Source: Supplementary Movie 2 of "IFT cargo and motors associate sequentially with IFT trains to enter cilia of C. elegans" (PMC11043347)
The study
The authors image single fluorescent proteins in the PHA/PHB chemosensory neurons in the tail of living, levamisole-sedated young adult C. elegans, to study how motors and other proteins of intraflagellar transport (IFT) get into cilia.

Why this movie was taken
It gives wild-type examples of four proteins, one per panel, all in grey: A, kinesin-II (KAP-1::eGFP); B, the kinesin-2 motor OSM-3 (OSM-3::mCherry); C, IFT dynein (XBX-1::eGFP); D, tubulin (TBB-4::eGFP). Only a small window (10-15 µm) covering the cilia and a short piece of dendrite is lit with a strong laser. Label already inside is bleached first, so bright spots are mostly single molecules newly arrived in the window; they also bleach. Labels in panel A mark the cilia and base; in every panel arrowheads point to the bases of the cilium pair and a long arrow runs along a cilium. Clock in min:sec, 00:00 to 00:39; most of the study's imaging was at 6.6 frames per second. Scale bar 2 µm.

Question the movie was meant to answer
How do single molecules of each protein behave around the ciliary base and in the cilium, and do the four proteins differ?

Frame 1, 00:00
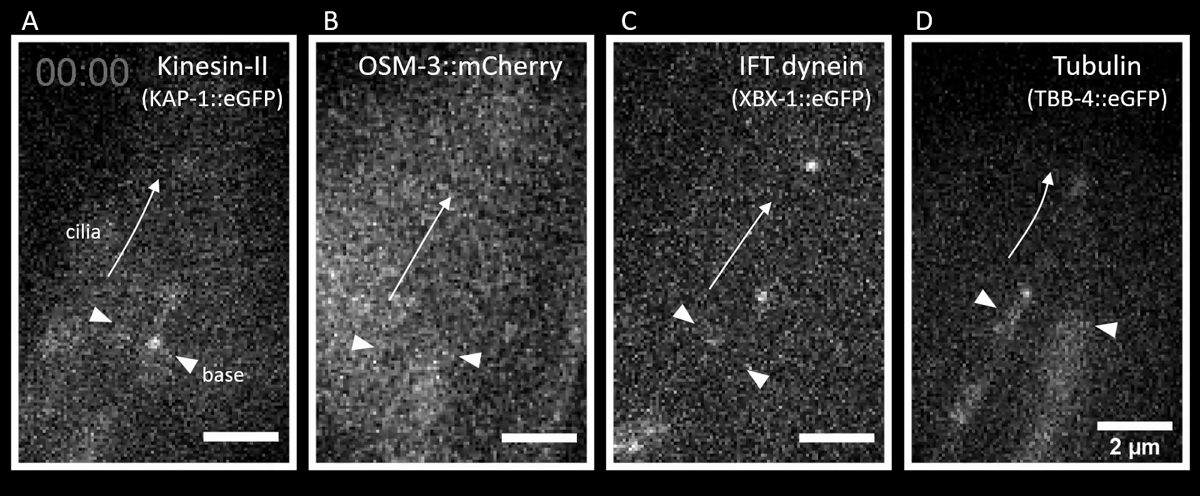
Each PHA or PHB neuron ends its dendrite in a sensory cilium, a microtubule axoneme separated from the dendrite by the transition zone at its base. From other work in C. elegans, IFT trains assemble at this base. Kinesin-II carries them through the transition zone and along the proximal cilium, OSM-3 progressively takes over toward the tip, and IFT dynein drives the return [PMC5331336]. Tubulin supplies the axoneme; in Chlamydomonas it enters both on trains and by diffusion [PMC4519115]. Proteins made in the cell body must therefore reach the base and either join a train or cross the gate on their own. With most label in the window bleached, the movie asks which route each newcomer takes.

At the start the four proteins are sparse and in different places. Kinesin-II has one bright spot right at a base, where a motor would wait or load. IFT dynein has one spot nearly 2 µm along a cilium and another more than 5 µm along, so both have already passed the gate. Tubulin has a spot just beyond one base, while both dendrites below glow diffusely, probably from a mobile soluble pool. OSM-3 shows only dendritic haze, with no clear single molecule. One frame cannot tell moving molecules from paused ones.

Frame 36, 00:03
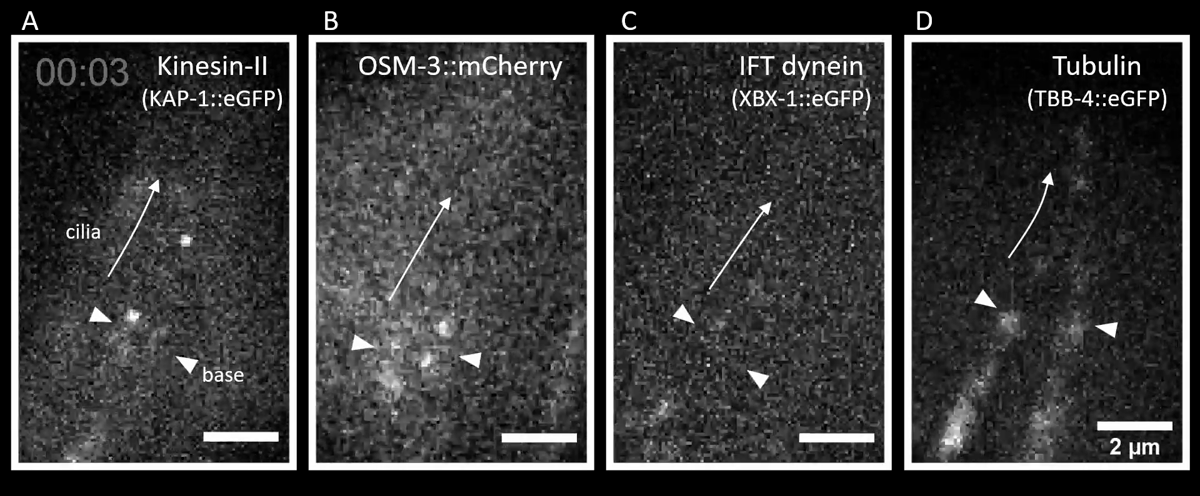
IFT trains are now carrying dynein, tubulin and probably kinesin-II along the cilium. In one cilium a kinesin-II advances steadily by about 1 µm in 1.5 s, and a new one then reaches that cilium's base. In the partner cilium, the kinesin-II noted at the base seems to shift outward by about 1.4 µm in under a second. That is too fast for a train crossing the transition zone, and a faint kinesin-II is already farther out, so it may be a diffusing molecule or a swap of molecules. Farther along, kinesin-II there holds for about a second, then creeps on.

The more proximal dynein moves about 1.5 µm outward in 2 s and nearly doubles its pace, as expected for inactive cargo on a train gradually handed to OSM-3. The distal dynein first barely moves, then gains about 0.4 µm in half a second before vanishing. One tubulin makes a similar accelerating run of about 1.4 µm from just beyond a base, so it is probably train-bound; a second briefly follows it. Bleaching or detachment could explain these losses.

Below the bases, dynein spots shift back and forth, and the dendritic tubulin haze fluctuates and extends to both bases, more like diffusion than transport. OSM-3 arrives late as several spots around and just beyond the bases; none yet shows a convincing directed run, so loading is only a possibility.

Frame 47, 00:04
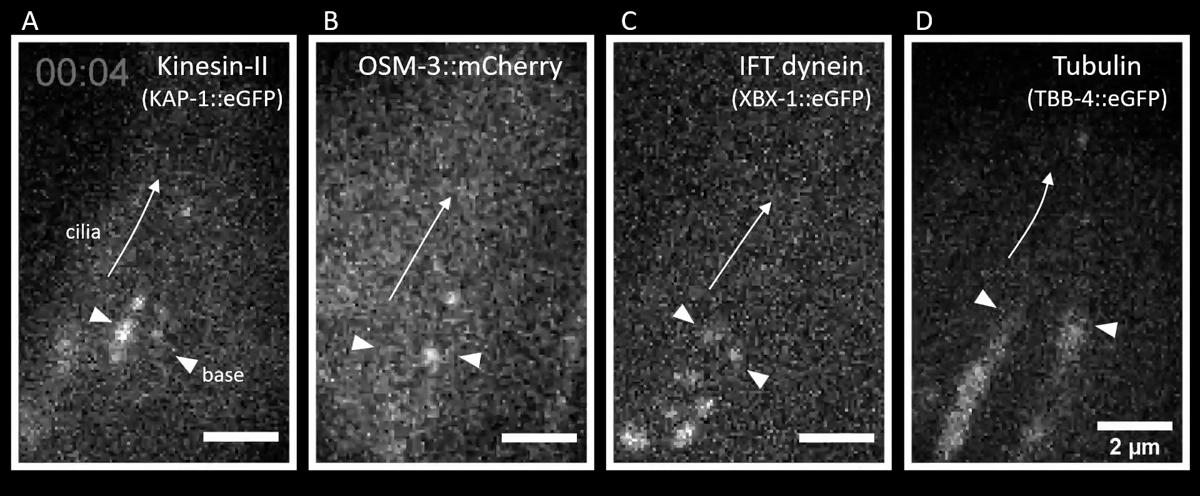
An OSM-3 molecule is now travelling into the cilium, which gives the directed run the last note lacked. From just beyond one base it creeps, then advances steadily, covering roughly 0.8 µm in about 1.1 s, as if its train has worked through the transition zone and is gaining speed beyond it. A second OSM-3 near the base stays almost put, so arrival and departure look like separate steps, perhaps while it waits for a train.

Kinesin-II arrives differently: a signal smears along the dendrite, then gathers at the base within a fraction of a second. That suggests several molecules diffusing in and being captured there, while the molecule already at the base inches outward. In the partner cilium, kinesin-II that had been creeping moves about 0.8 µm outward in a second, a pace that fits a train, and reaches nearly 4 µm from the base. Dynein spots still jump around in the dendrite, but one or two now settle near the bases.

In the distal cilium, a tubulin holds almost still for most of the interval, then fades. It may be bound to the axoneme or paused, and bleaching could explain its loss. Dendritic tubulin keeps fluctuating, as diffusion would predict.

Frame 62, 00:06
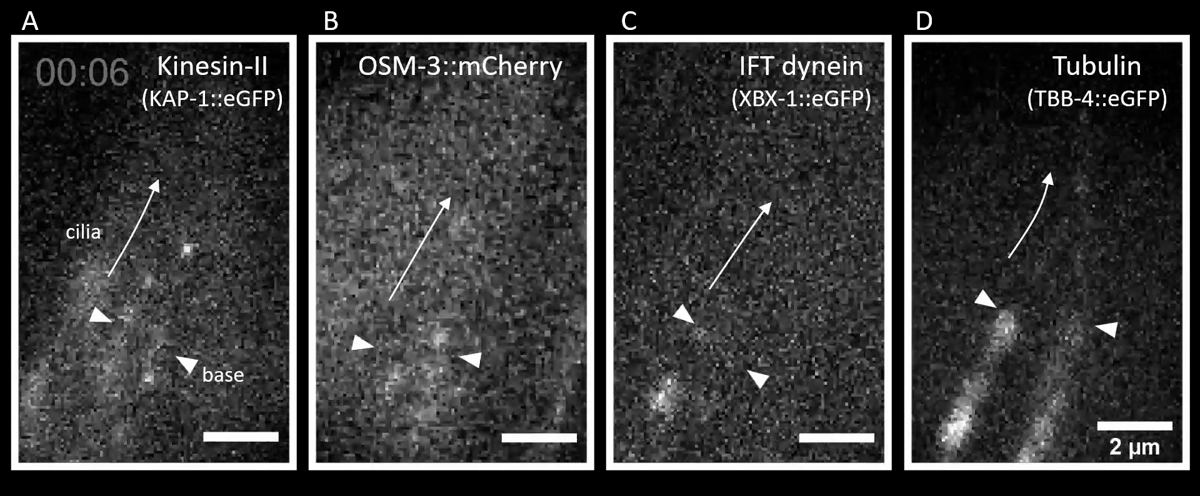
Kinesin-II is now crossing the slow early part of the cilium. The molecule just beyond one base, which earlier only inched, advances at every step by about 0.7 µm in 1.5 s, a pace that fits a train working through the transition zone. Farther along the partner cilium, a kinesin-II sits almost still, fades, then a spot appears closer to the base and moves inward quickly. If it is the same molecule, it has paused and turned, probably handed to dynein for return, although a second molecule is possible.

OSM-3 near the base, which had stayed put, now creeps outward by about 0.4 µm, so its wait may be ending. Another jumps up the dendrite, then is lost, and the OSM-3 ahead in the cilium also disappears, by bleaching or escape.

Most dynein shuffles in the dendrite without entering. The molecules I described as settling near the bases fade, so that contact was brief, or they bleached. Dendritic tubulin repeatedly floods up to the bases and recedes, while only faint spots flicker in the cilia.

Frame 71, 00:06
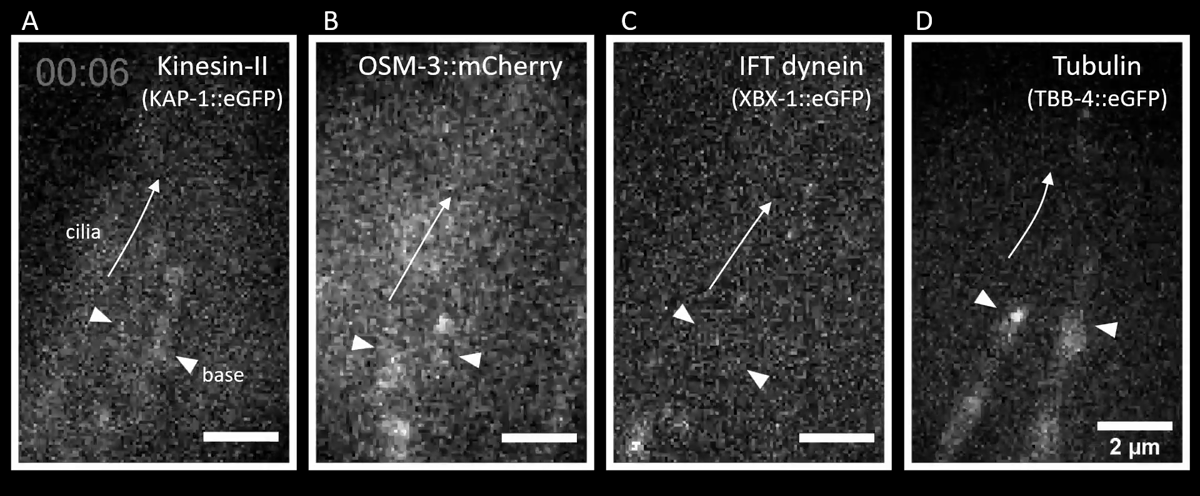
Dynein-driven return probably explains the kinesin-II that turned back in the last note: it keeps moving toward the base by about 1.5 µm in under a second, then is lost, perhaps by bleaching or release from its train. From other work, dynein drives returning trains at about 1.7 µm/s in these cilia [PMC5331336], so the pace fits. The positions form one fairly smooth path from the pause, which strengthens the turnaround reading. Other kinesin-II gathers briefly below the other base and disperses, so reaching the base does not guarantee loading.

OSM-3 just beyond one base creeps outward by another 0.3-0.4 µm, much more slowly than that return, consistent with a loaded train working through the transition zone. Another OSM-3 appears briefly below the partner base without visibly entering.

Dynein in the dendrite retreats from the base and scatters, as freely diffusing molecules would. Tubulin again fluctuates along both dendrites, with one spot flickering at or just past a base. Its haze fades sharply there, suggesting that the gate limits diffusive entry.

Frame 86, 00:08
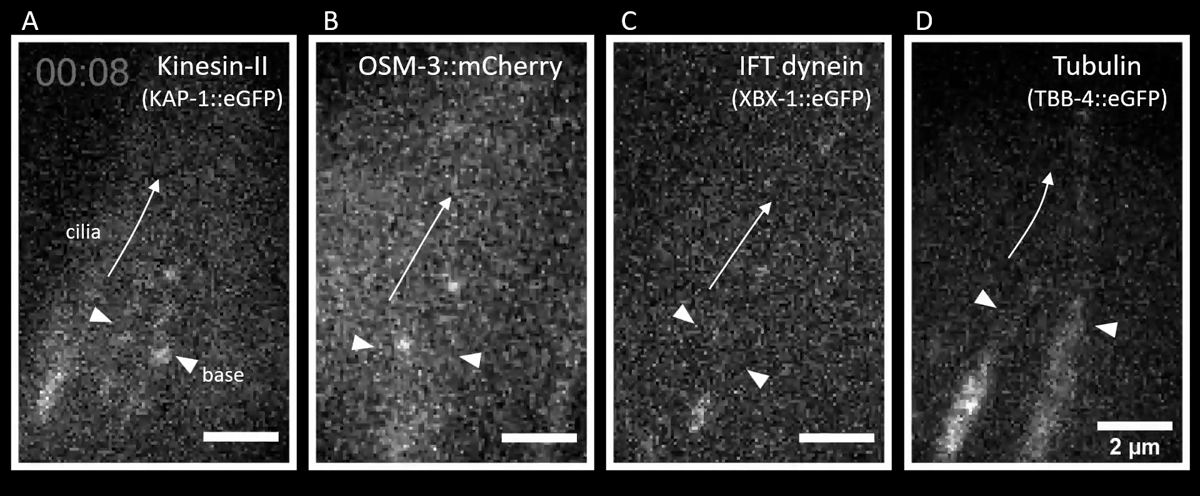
OSM-3 is now leaving the slow gate region and speeding up. The molecule creeping just beyond one base covers about 1 µm in 1.5 s, with the longest steps at the end, as if its train has cleared the transition zone. At the partner base, another OSM-3 arrives from the dendrite and inches outward by about 0.5 µm, almost disappearing once. This slow start suggests capture by a train rather than free diffusion, which would make the spot jump back and forth.

Tubulin makes the same slow start. A bright tubulin gathers at one base, holds for a few tenths of a second, then dims and creeps about 0.7 µm outward in just over a second, so it has probably boarded a train rather than slipped through the gate on its own.

Kinesin-II gathers just beyond one base. One spot now lies farther out and another sits at the base, perhaps departure followed by a fresh arrival, although the link is uncertain. Dynein shifts up the dendrite as a cluster but stops short of the base. A single dynein about 2 µm inside a cilium advances about half a micrometre before dimming, which fits train-bound cargo whose entry was too faint to see.

The dendritic tubulin pool then refills, yet the cilia stay dim, which supports restricted entry.

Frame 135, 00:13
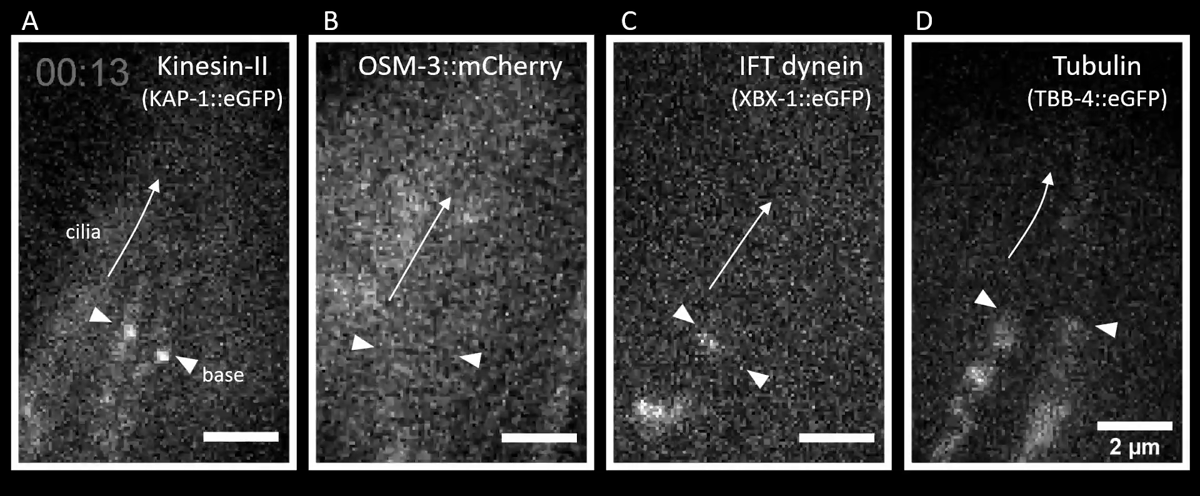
OSM-3 and tubulin are now carried through the gate and far along one cilium each. The OSM-3 that was inching outward quickens from about 0.4 µm/s to almost 1 µm/s and travels roughly 4 µm in 5 s, as expected when a train leaves the transition zone; faint stretches leave some doubt about identity. The OSM-3 ahead in the other cilium is soon lost. The tubulin that crept from a base also speeds up, covering more than 2 µm in 2 s, so it is probably IFT cargo throughout. Another tubulin far out stays put for nearly 3 s, probably bound to the axoneme, while a moving spot passes it; a third is held just beyond the other base.

Kinesin-II instead returns. After a short outward step it moves inward by about 2.8 µm in 2.5 s, at nearly 2 µm/s at first, slows in the early cilium, then holds at the base. It turned well short of the tip and is probably dynein cargo slowed by the transition zone. On the way it meets a kinesin-II creeping outward and only one spot remains, so identity is uncertain. A second kinesin-II brightens at the partner base.

Dynein keeps shuffling in the dendrite, but one molecule holds at one base for about 2 s, then another docks at the partner base, both probably captured.

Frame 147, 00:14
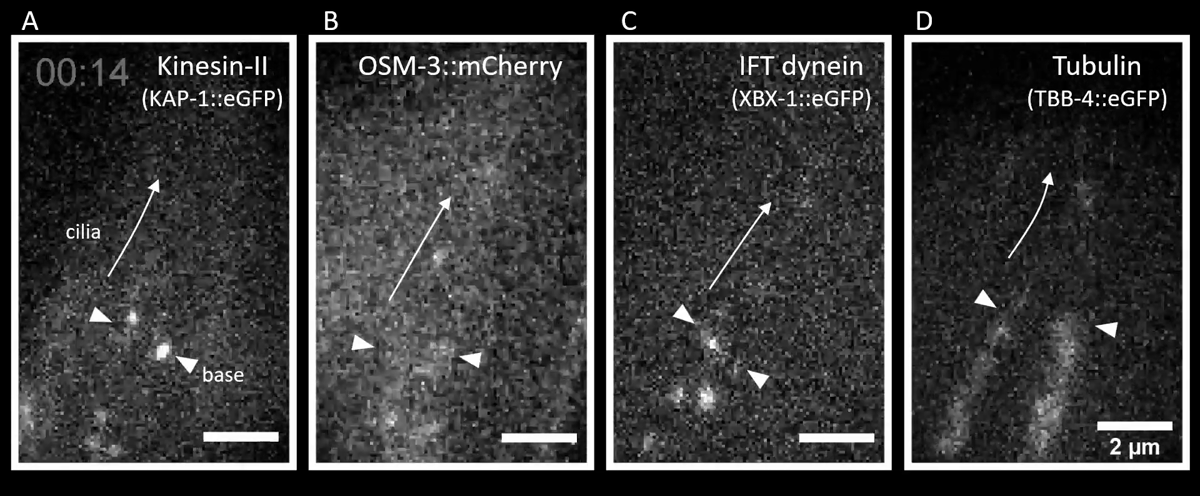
Kinesin-II is now held at both gates. Where the returning molecule stopped, the signal roughly doubles within a few tenths of a second and then hardly moves, so a second kinesin-II has probably been captured beside it. The return therefore ended at the base, with no sign of retreat into the dendrite. At the partner base, a different kinesin-II edges outward by about 0.4 µm in just over a second, the crawl expected of a motor on a train entering the transition zone.

OSM-3 well beyond the gate runs outward roughly 1 µm in about a second, though it is faint; it is probably the molecule followed from the base in the last note. Another appears midway along a cilium and shifts back and forth, so OSM-3 may also pause or detach there.

Dynein repeatedly disappears and reappears at one base, always at nearly the same place, while dendritic spots shuffle. That suggests renewed capture, exchange or a blinking label at one site. Tubulin surges to both bases, leaving only faint, shifting ciliary signals with no trackable run.

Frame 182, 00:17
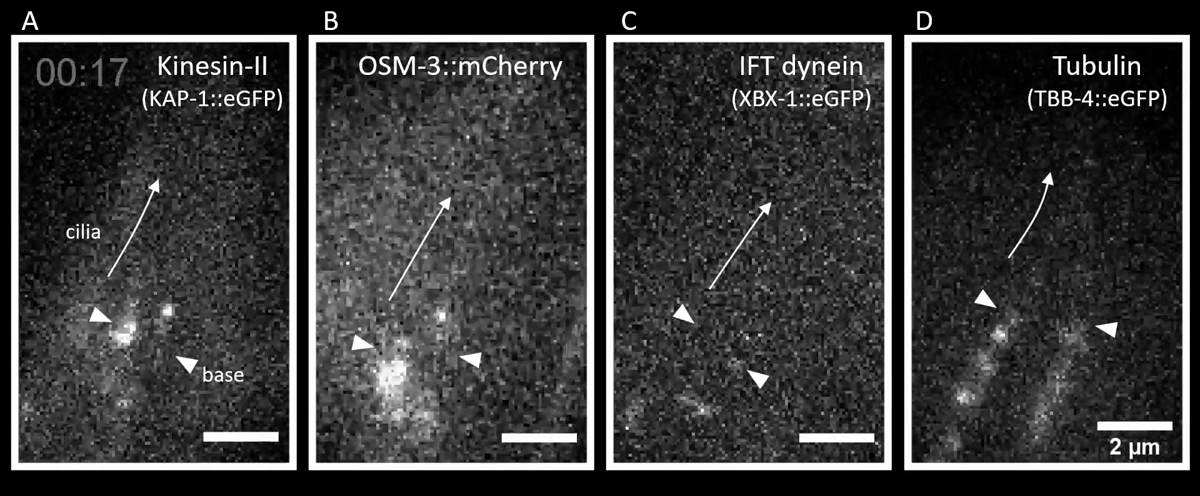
Kinesin-II at the base where the earlier molecule had returned is now entering the cilium. Two seem to be waiting there; the signal falls by nearly half, then one spot advances almost without a step back, by about 1 µm in roughly 2.5 s. This fits a molecule held at the gate joining a departing train. The departing one may be the returned molecule, reused without going back to the dendrite, or its newly captured neighbour. At the other base, the kinesin-II that was edging outward is lost and newcomers gather.

OSM-3 repeats this sequence: it appears at one base, hesitates, creeps, then speeds up near the end, about 0.8 µm in all, as if its train is clearing the transition zone. Below the other base, OSM-3 brightens suddenly over a broad patch, probably many molecules arriving together.

Dynein is docked at both bases. The one seen flickering at the first base inches outward by about 0.4 µm in the last second before it vanishes, perhaps just starting through the gate. The other holds for more than a second and a half and is also lost, through bleaching or release. Tubulin lingers at one base, then gives way to spots below it; transient capture there did not lead to a visible run.

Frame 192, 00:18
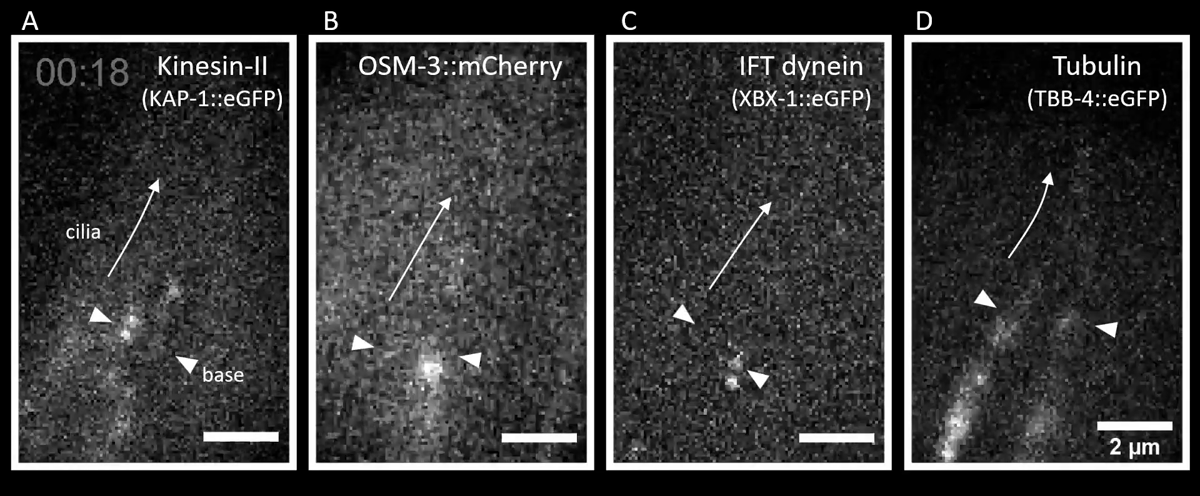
OSM-3 supply is reaching one base after another in short bursts. The broad patch below one base disperses within a few tenths of a second, without a visible pulse entering that cilium. A second wave then smears up the partner dendrite and condenses into a compact spot just below its base. This looks like diffusive delivery followed by brief capture, and arrival again does not guarantee loading. Meanwhile the OSM-3 already past that partner base keeps moving outward, about 0.5 µm in under a second, before it fades, probably by bleaching.

The kinesin-II entering the partner cilium advances by about 0.5 µm without reversing and dims. At the other base, two kinesin-II lie close together: one edges outward by about 0.2 µm, as if starting through the transition zone, while the one behind it stays held.

Dynein leaves its scattered dendritic positions and resolves into two spots at one base, so at least two molecules have probably gathered there. Tubulin refills mainly one dendrite, yet the cilia remain dim, again favouring restricted entry.

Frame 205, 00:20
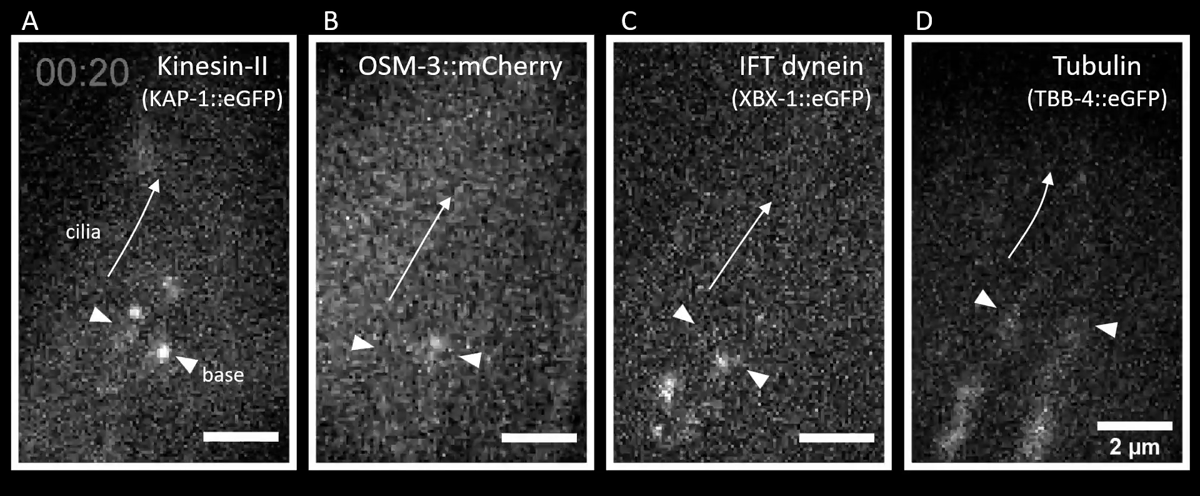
A new batch of dynein is coming up one dendrite while the earlier pair at the other base thins out. The two spots there merge to one and fade below detection, then one reappears, so capture looks brief or is being renewed; bleaching could also explain the loss. In the other dendrite, a bright patch appears, spreads and shifts irregularly, ending almost 1 µm closer to its base but about 2 µm short. It is probably several diffusing molecules rather than a directed train.

Kinesin-II that had started just past one base keeps creeping outward, by about 0.2 µm, without stepping back. In the partner cilium, the kinesin-II steps out by about half a micrometre, then drops back a similar distance, so it has probably turned well short of the tip, although a swap of molecules is possible. Newcomers below it condense into one bright spot at the base.

OSM-3 follows the same supply pattern: the burst below the partner base disperses, leaving a single compact spot. Tubulin drains from one dendrite and only begins to return to the other, and the cilia stay dim, so dendritic supply rises and falls without a visible pulse crossing the gate.

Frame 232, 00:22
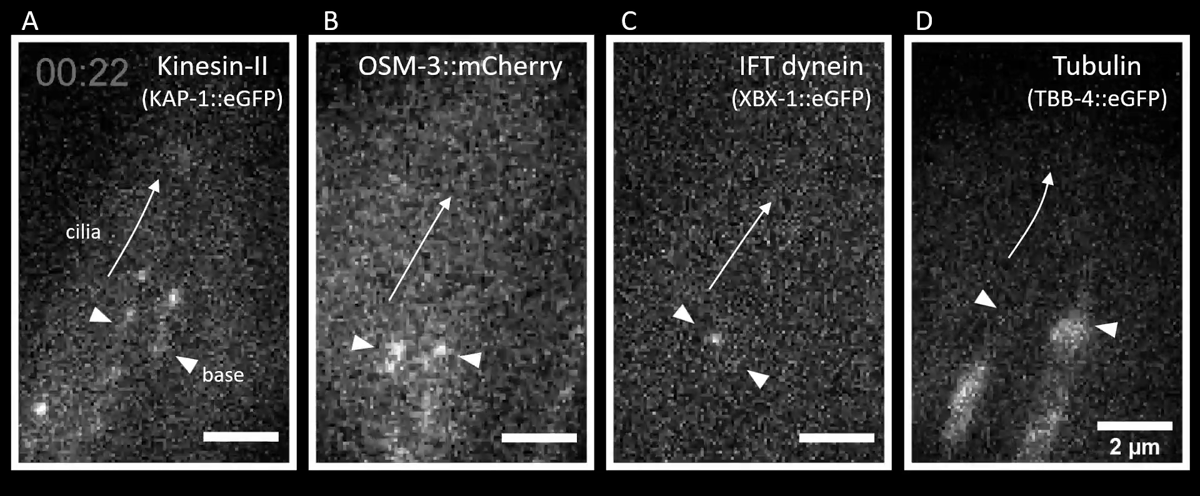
Kinesin-II that was creeping just past one base is now travelling into the cilium, gaining about 1 µm in under 3 s with no clear step back, so it has probably crossed the gate on a train. In the partner cilium, kinesin-II drifts back toward the base, then appears farther out and comes in again, possibly several molecules overlapping or one turning repeatedly, while the molecule at that base creeps outward by about half a micrometre.

OSM-3 may be doing the same: after a brief disappearance it is seen about 0.6 µm farther out over a second, then is lost. A fresh burst then smears up the dendrite and gathers at both bases within a few tenths of a second, supporting repeated diffusive supply.

Most of the dynein batch that seemed to be approaching falls back in the dendrite and disappears, so it was not on a directed run. Dynein gathered at the other base fares better: one spot separates and edges about half a micrometre outward in roughly 1.5 s before it is lost, the crawl expected at the start of entry. A newcomer then docks just beyond the first base. Tubulin piles up at one base, with only a faint tail beyond it.

